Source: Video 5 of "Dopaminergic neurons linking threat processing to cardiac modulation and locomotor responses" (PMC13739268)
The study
The authors record heartbeat and behaviour at the same time in tethered adult male Drosophila melanogaster, and study how the brain, heart and behaviour are related during mechanical threat (air puffs).

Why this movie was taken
It belongs to a test in which the heart is manipulated directly, without air puffs. Cardiomyocytes express the light-gated anion channel GtACR1 (Hand-GAL4); a 28 ms green pulse (530 nm) is delivered to the heart. Test flies were fed all-trans retinal; this fly is presumably one, but the caption does not say. Middle panel: infrared view of the conical heart chamber through the intact dorsal cuticle. Bottom panel: side view of the fly, glued by its back to a coverslip, on an air-supported 8 mm foam ball; blue dots and lines are automatically tracked body parts. The top panel is black in the first and last frames; it may carry a stimulus label. Acquired at 70 Hz, played at 0.25 speed; no clock or scale bar visible.

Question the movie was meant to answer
Does the light pulse to the heart affect the heartbeat, and does the fly's behaviour change or not?

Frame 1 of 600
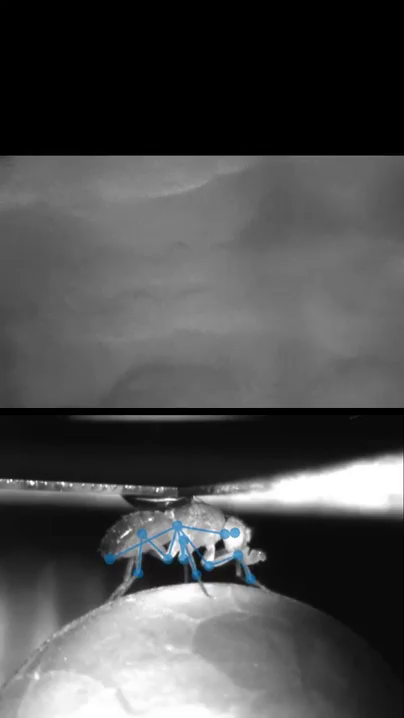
The fly's heart is a muscular tube beneath the dorsal abdominal cuticle, with its widest part, the conical chamber, at the front of the abdomen. Its cardiomyocytes generate their own rhythm, typically several beats per second in adults, while nerves and hormones adjust its rate and direction. Each contraction moves hemolymph through an open circulation; oxygen travels separately through tracheae, so a brief pause should not immediately starve the brain or leg muscles.

Here the cardiomyocytes carry GtACR1, which opens a chloride conductance in green light. Depending on the chloride gradient, that current could clamp, hyperpolarise or depolarise the cells, so a 28 ms pulse might silence, delay or reset a beat. The experiment asks whether disturbing the heart, without a threat, also changes behaviour, as it might if the brain senses cardiac state.

At this moment the fly is upright on the ball, wings and dorsum up, its legs bent beneath it and at least some feet reaching the surface; the structure projecting below the head is probably a partly extended proboscis. Through the cuticle, the heart region shows only soft, low-contrast bands, and the chamber's phase cannot be read. The blank top panel gives no sign of stimulation. One still cannot establish beating, walking or rest; this is the presumed pre-pulse baseline.

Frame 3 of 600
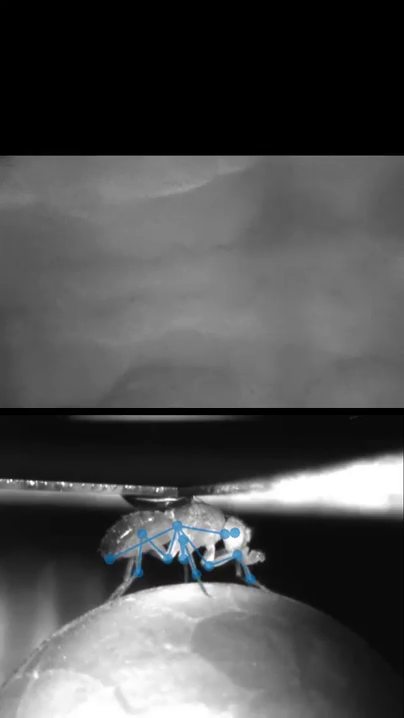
The heart is probably at the end of a contraction: in the middle of the cuticle window, the dark line on one side and the pale band on the other lie close together and edge slightly closer between the first and third frames, while the larger shadows around them stay nearly in place. Cardiomyocytes shorten around the tube and then relax as elastic tissue and wing-like alary muscles help reopen it, so wall displacement within tens of milliseconds is plausible. At 70 Hz acquisition and quarter-speed playback each movie frame is about 8 ms of fly time, with many camera frames shown twice, so this interval is only about 17 ms, a small part of a beat. The walls are faint, and abdominal muscle or gut movement could also shift these bands.

The fly holds its stance, with no visible step. The ball pattern drifts only slightly toward the rear, too little to call walking. With the top panel still blank, nothing indicates the light pulse, so this remains presumed baseline.

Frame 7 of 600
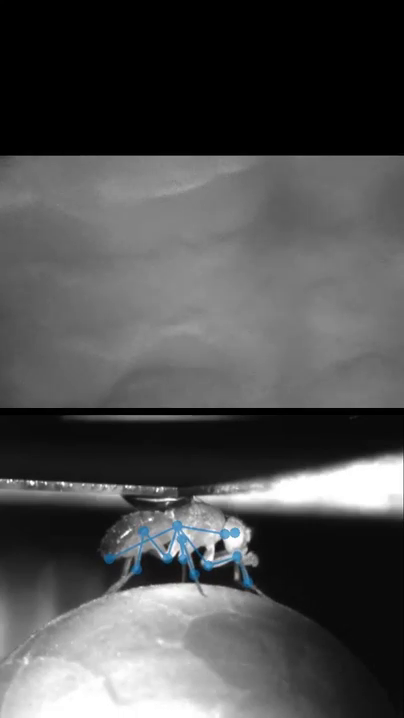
The heart chamber probably begins to relax and fill: the dark line and the pale band that were crowded together move steadily apart, leaving a smoother, paler zone between them. Outward wall movement on both sides at once, within about 33 ms, fits elastic recoil of a tube just released from contraction, although the walls are too soft-edged to exclude movement of neighbouring tissue.

The feet stay on the ball and are carried rearward with its surface by only a few percent of a body length, and none lifts or swings forward. Leg muscles sweeping planted limbs backward could produce this, but so could feet yielding to a ball that is already moving, and without a step cycle it is not evidence of walking. The presumed proboscis draws back toward the head, probably a muscle-driven retraction. The top panel is still blank, so none of these movements can be assigned to the light pulse.

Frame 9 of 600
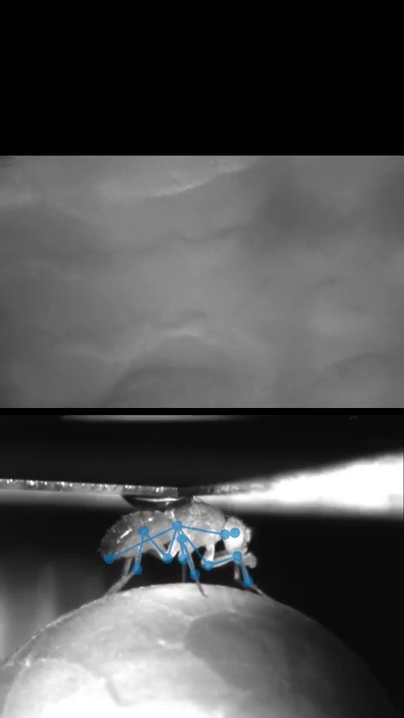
The heart chamber keeps widening: the faint dark line on one side and the pale arch on the other continue to separate, while the broader shadows stay nearly in place. With the legs quiet, stepping is an unlikely cause, so relaxation of the heart wall is the more plausible reading, though gut or abdominal muscle could still contribute.

The fly holds a supported stance: the feet keep their places and the ball's rearward slide has ended. The leg muscles are probably holding posture, with little net drive on the ball, which makes slow walking less likely than a brief push or passive yielding to a moving ball. The proboscis is still withdrawing, by a smaller amount in this short interval of about 17 ms. There is still no sign of the light pulse.

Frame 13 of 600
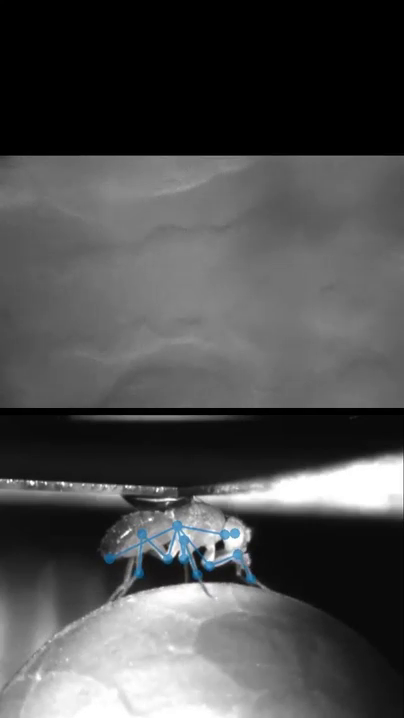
The heart chamber is probably completing its filling. The dark wavy line and the pale arch on either side of the central zone move further apart over about 33 ms and are now at their widest, about 80 ms after they were closest. Elastic recoil and alary muscle pull would widen the tube this way. The two sides moving in opposite directions argues for one hollow tube opening between them, rather than the whole abdomen sliding, but the walls are not clearly outlined.

The planted feet meanwhile reverse their small movement: they shift slightly toward the head together with the ball surface, and none lifts. The ball is thus back near its starting place about 0.1 s after the first frame, which looks like rocking of the ball under standing legs rather than slow walking. The proboscis keeps withdrawing toward the head. The top panel stays blank, so these look like baseline movements.

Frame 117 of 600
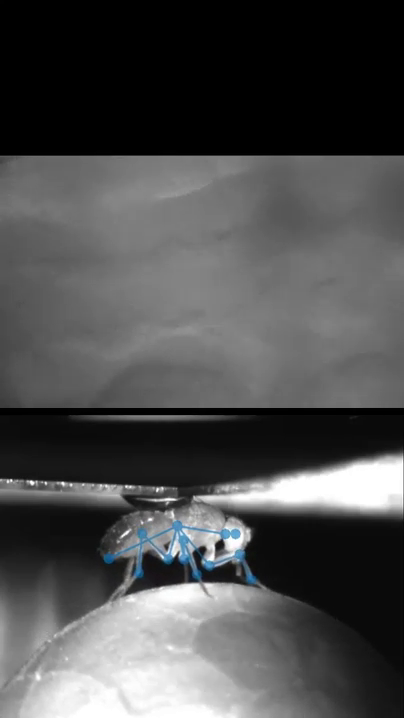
The heart is beating rhythmically, because its wall movement repeats: since the last note the two wall lines have crowded together five times and parted again each time. That regular return supports the earlier reading of chamber filling and makes gut or posture shifts a less likely cause. One full cycle takes 21 to 22 movie frames, about 0.18 s, or 5.5 beats per second, close to the 5.7 per second reported for a resting adult in other work (PMC7324573). Pacemaking by the cardiomyocytes therefore appears intact.

The fly stays standing throughout, with all visible feet planted and the proboscis tucked against the head. The ball and the feet on it rock back and forth about ten times per second, nearly twice the heart rate and not a multiple of it, so this motion does not come from the heartbeat. The heart window also brightens and dims at that same faster rate, so the rocking is probably a vibration or power-line effect sampled by the camera rather than leg activity. The top panel remains blank, and nothing suggests GtACR1 activation.

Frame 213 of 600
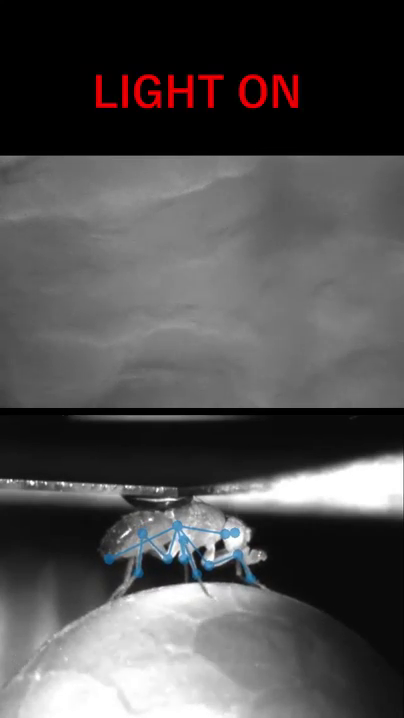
The green pulse now reaches the fly: the ball beneath the abdomen flares for two movie frames, just before this one, and the top panel shows LIGHT ON, together matching the programmed 28 ms. If this fly received retinal, GtACR1 channels in its cardiomyocytes should be open, shunting their membrane voltage.

Until then the heart kept beating, with four more contractions at the earlier rate. The last ended about 0.1 s before the flash, and the pulse finds the chamber refilled and nearly wide open. No forced contraction is visible, but about 15 to 20 ms is too short to show a missed beat. This last filling already slowed roughly 40 ms before the flare, which could be natural variation or a small timing offset between the heart and behaviour cameras. Folds that appeared beneath the pale arch well before the flash probably reflect an abdominal or tissue shift.

The fly also re-extended its proboscis, starting about 0.6 s before the flash, so the pulse did not cause it. The feet stay planted through the flash, with no immediate startle; a slower response remains possible.

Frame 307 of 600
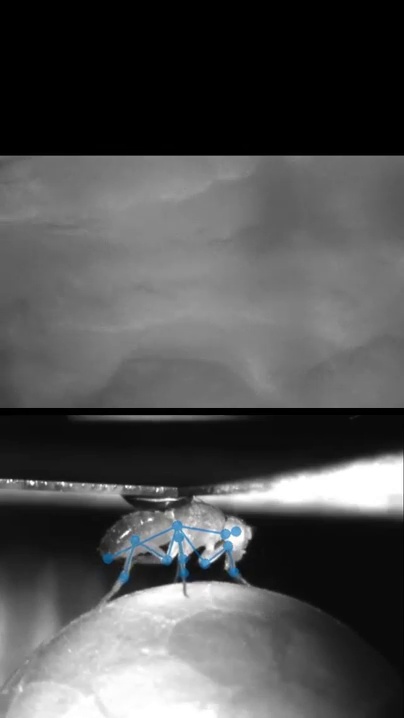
The heart stopped after the pulse and has since restarted. Its walls stood almost still in the wide, relaxed position for about 0.35 s after the flash, about twice a normal cycle, so roughly two expected contractions never came. This fits GtACR1 shunting the cardiomyocytes. In larval fly hearts the same channel abolishes contractions, probably by clamping the voltage rather than hyperpolarising it (PMC6789470), and in rabbit heart cells its current fades with time constants of about 50 and 220 ms (PMC6304430), so an arrest far outlasting a 28 ms pulse is plausible. The chamber then contracted in two steps and settled into a regular cycle of about 0.2 s, slightly slower than before; the wall pattern is also shifted and fainter, so stroke size cannot be compared.

While the heart stood still the fly changed posture. About 0.1 s after the flash the proboscis began to withdraw, and the planted feet slid rearward with the ball, both nearly complete by 0.2 s. The fly then stood quietly through the restart, with no step or escape. The cause is open: it also retracted its proboscis before any light, and it may have seen the flash. The folds beneath the arch faded around the restart.

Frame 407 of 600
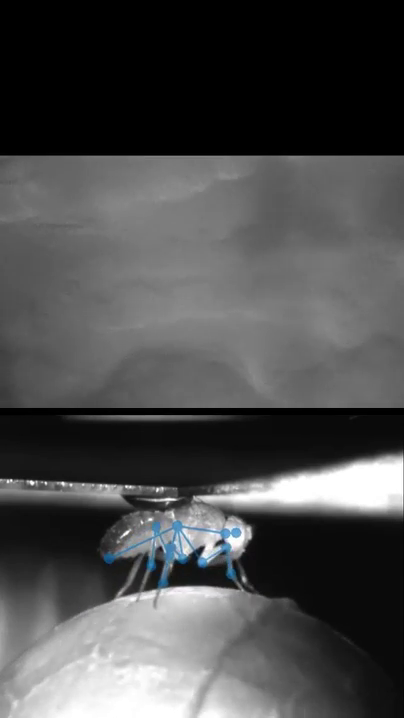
The fly is now walking, about 1.6 s after the pulse. The first foot lifted about 0.8 s after the flash, when the far hind leg swung forward and the far front leg followed within about 50 ms, and the ball has since rolled well past its resting pattern. In the latest steps the near front leg reaches forward and plants, while the near middle foot stays down and sweeps rearward with the ball. The near hind leg lifts from full rearward extension and swings quickly to land close behind the middle foot. The opposite front leg swings in turn. This alternation of power stroke and return stroke points to rhythmic leg circuits in the ventral nerve cord. The middle leg's stance of at least 16 frames, about 130 ms, suggests a slow gait.

The heart keeps cycling, its wall lines crowding together and parting about every 0.2 s, close to five beats per second, so beating and stepping coexist.

Walking began about 0.5 s after the heart had restarted, so it is not a movement made during the arrest. Spontaneous walking is as plausible as a delayed effect of the pulse.

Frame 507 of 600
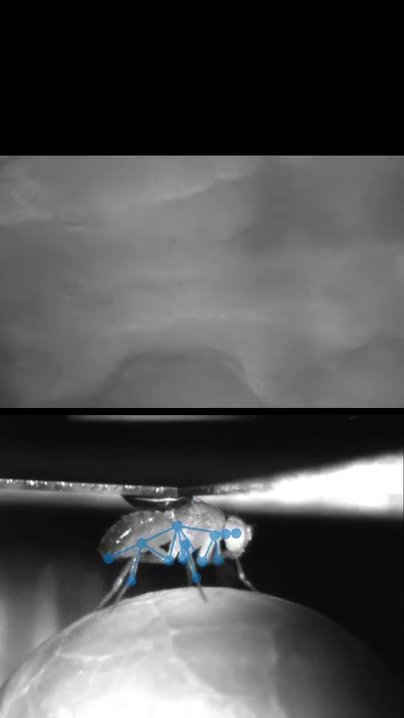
The fly is still walking forward, about 2.5 s after the pulse. Its near middle leg swings forward and replants within about two camera frames, under 30 ms, while the opposite front leg swings with it and lands at about the same time. The near hind leg, just replanted, pushes rearward on the ball, and the near front leg starts to lift only after those two have landed. That alternation resembles the tripod coordination of walking flies, though the far legs are too hidden to confirm it. The changed ball pattern shows that the surface has rolled substantially since the earlier stepping.

The heart goes on contracting and refilling about every 0.2 s, and in the latest cycle the closely spaced wall lines part again as the chamber refills. Pacemaking therefore persists through sustained stepping, a little slower than before the pulse. The refilling nearly coincides with the leg swing, but one coincidence does not show coupling. Walking this late remains compatible with spontaneous activity.

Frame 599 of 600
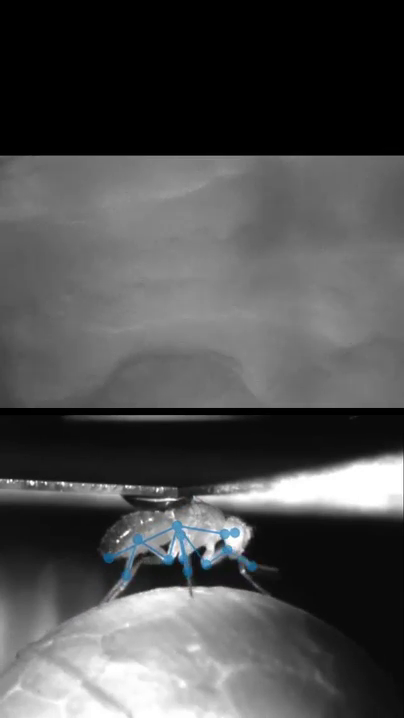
The fly is stepping slowly with its front legs while the middle and hind legs brace it, about 3.2 s after the pulse. The far front leg lifts, reaches forward and plants over about five frames, roughly 40 ms, while the ball makes little progress. Once that foot lands, the near front leg swings out and is still airborne at this moment. The planted middle foot now sweeps rearward with the ball, so propulsion begins late. One leg swings at a time here, so the tripod suggested earlier does not hold for this short bout. Slow flies are reported to use tripod less and other leg patterns more (PMC3545443), though another study found modified tripod in nearly all steps (PMC7932689), and probing for a foothold is possible.

The heart contracts about every 22 frames, or 0.18 s, in this interval, back near the pre-pulse rate. Pacemaking therefore shows no lasting damage from the arrest. Late stepping alone cannot be attributed to the pulse.

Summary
The fly's heart is a muscular tube whose cardiomyocytes generate its rhythm, while leg circuits in the ventral nerve cord drive posture and walking. One movie frame is about 8 ms of fly time, so the movie covers about 5 s. Before the pulse the chamber contracts every 21 to 22 frames, 0.18 s or 5.5 beats per second.

The fly stands with planted feet while the ball rocks under it about ten times per second. The proboscis is out at the start, in by about frame 16, and out again from about frame 134.

The pulse comes at frames 211 to 212, labelled LIGHT ON at 212 to 214. The heart walls then stand nearly still, wide open, until about frame 250 to 254. The chamber contracts in two steps and returns to regular beating, at first every 24 frames or so (about 5 per second), and near the earlier rate by the end. During the standstill, from about frame 224, the proboscis withdraws and the planted feet slide rearward with the ball. Stepping begins near frame 312, 0.8 s after the flash, and continues to the end.

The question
For the heart, yes: a 28 ms pulse is followed by an arrest of about 0.35 s in the relaxed state, with roughly two beats missing, then recovery. No other pause like it occurs in this movie. This fits GtACR1 clamping the cardiomyocytes, as it does in larval fly hearts (PMC6789470), and slow channel closing measured in rabbit heart cells (PMC6304430). The last filling slowed about 40 ms before the visible flash, so the exact onset is uncertain.

For behaviour, this movie cannot decide. There was no startle or step during the arrest, only a proboscis withdrawal and a postural slide about 0.1 s after the flash, and walking began 0.5 s after the heart restarted. The fly had moved its proboscis without light too. Spontaneous action, seeing the light, or sensing the arrest could each explain these; one trial without a retinal-free control cannot separate them.

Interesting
1. The heart stops relaxed, with no forced contraction. In rabbit heart cells and zebrafish hearts, brief GtACR1 pulses depolarise and trigger a beat (PMC6304430), so here the current may have shunted the pacemaker, or the pulse may have fallen when the cells could not fire. Confidence in the arrest is high, in the mechanism low. Test with pulses at different beat phases and voltage recording.

2. The posture change falls inside the arrest. It could reflect sensing of the pause, vision, or chance. I am confident of the timing, not the cause. Test with many trials, retinal-free and blinded controls.

3. After the pause the beat is about 10% slower for roughly 2 s, and the wall pattern is shifted and fainter. Residual chloride current, a change in beat direction, or an abdominal shift are possible; confidence is low. Test by imaging the heart at two places along its length.

